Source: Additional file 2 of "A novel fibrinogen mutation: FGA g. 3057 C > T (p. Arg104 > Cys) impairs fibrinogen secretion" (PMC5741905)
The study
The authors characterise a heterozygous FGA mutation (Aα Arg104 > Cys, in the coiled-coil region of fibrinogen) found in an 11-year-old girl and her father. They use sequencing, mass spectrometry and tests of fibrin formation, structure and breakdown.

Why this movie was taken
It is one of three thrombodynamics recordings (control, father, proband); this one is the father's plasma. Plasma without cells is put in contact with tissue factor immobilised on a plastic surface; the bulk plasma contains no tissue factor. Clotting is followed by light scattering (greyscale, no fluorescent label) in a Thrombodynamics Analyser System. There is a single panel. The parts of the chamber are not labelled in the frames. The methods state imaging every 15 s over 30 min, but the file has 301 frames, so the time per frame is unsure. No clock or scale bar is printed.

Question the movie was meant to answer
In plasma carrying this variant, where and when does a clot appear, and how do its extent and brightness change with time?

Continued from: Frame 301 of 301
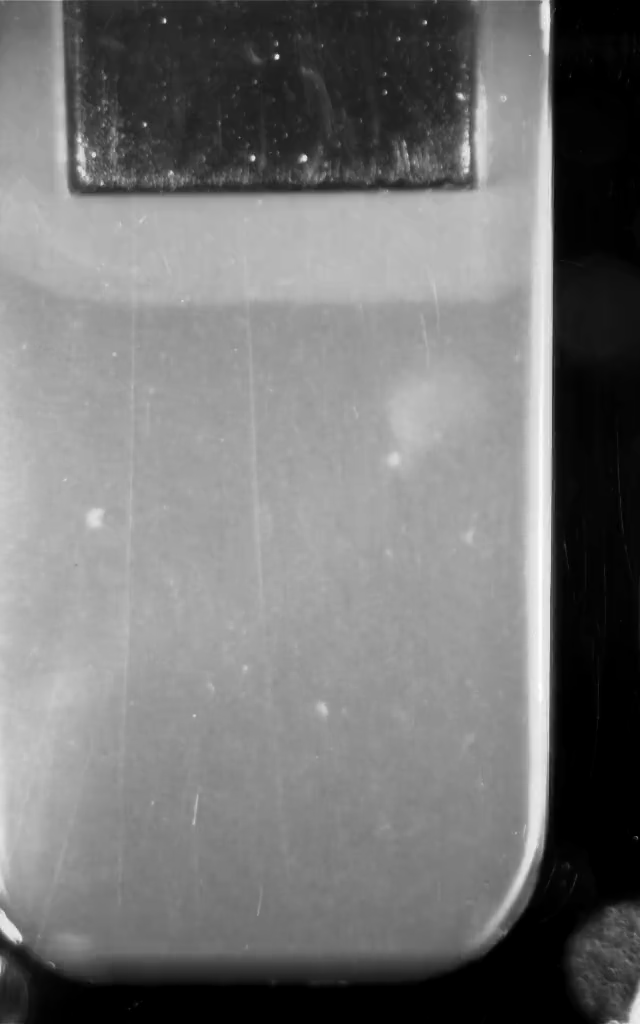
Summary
Tissue factor on the activator starts clotting locally. In other plasma work, it drives factor Xa and thrombin formation; thrombin then cleaves fibrinogen and amplifies its own production through factors V, VIII and XI, while inhibitors restrain its spread. The resulting fibrin scatters light.

In the father's plasma, no clot is visible through about frame 7. Fibrin lines the activator face by frame 14, forms a distinct band by frame 20, and also forms along both flanks by about frame 30. Growth is fastest early and slows until about frame 192, then holds a nearly steady pace: the layer thickens 1.8- to 1.9-fold between frames 115 and 301. The front stays flat and continuous. The formed clot brightens little, without visible lysis. Most bulk plasma remains fluid, but a separate hazy patch appears from about frame 85 to 90 and enlarges to the end, probably as a second clot.

Times are uncertain: 301 frames mean about 6 s each if spanning 30 min, or 75 min in total at 15 s each. Another study recorded a Thrombodynamics assay every 6 s for 30 min (PMC7764115), which would give this frame count, so 6 s is more likely.

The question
The movie largely answers the question in frames. Fibrin first appears at the activator face between frames 7 and 14, then extends outward through frame 301 without a plateau. Frames 115, 192, 249 and 301 show the sustained spread. Brightness rises as the layer forms, then increases only slightly while the clot enlarges; after frame 251 the compressed film cannot report it. The main front never fills the chamber.

Matched frame for frame, and assuming the same interval and magnification, the control clot starts a few frames earlier, but the father's layer thickens faster at first. From frame 115 to 301 both fronts advance by the same distance and slow alike, so this one comparison shows no impaired spread. The control's clot adds about twice as much signal, but the father's and proband's plasma is already far brighter before clotting. Plasma turbidity or imaging settings could explain that, so weaker scatter cannot be assigned to Aα Arg104Cys. Absolute speed and size need a reliable clock and scale.

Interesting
1. The hazy patch enlarges from about frame 85 to 90 to the end, late on as a ring around its edge, while its adjoining speck stays fixed and others move. It is probably a spontaneous clot, like those seeded by microparticles and factors IXa and XIa in other patients' plasma (PMC3909194). I am fairly confident that it is fibrin, but not of its seed. Separate scattering bodies also grow in the control and proband recordings, so this is not specific to the variant. Repeat runs with particle-depleted plasma, a thrombin inhibitor or labelled fibrinogen would test it.

2. The front's pace falls by about a quarter between the intervals ending at frames 154 and 192, then stays nearly constant to frame 289. Local thrombin feedback could sustain such growth far from tissue factor, though diffusion, notably of factor IXa, is not excluded. I am confident of the pace, less so of the mechanism. Blocking factor XIa and imaging a fluorogenic thrombin substrate would test it.

3. A speck drifting beside the activator stops by about frame 38, just as fibrin from the flank reaches it, and stays fixed to frame 301 while bulk specks move. Fibrin probably traps it, but wall adhesion would look similar. My confidence is moderate. Tracer beads at several depths, with and without thrombin inhibition, would map gelation.

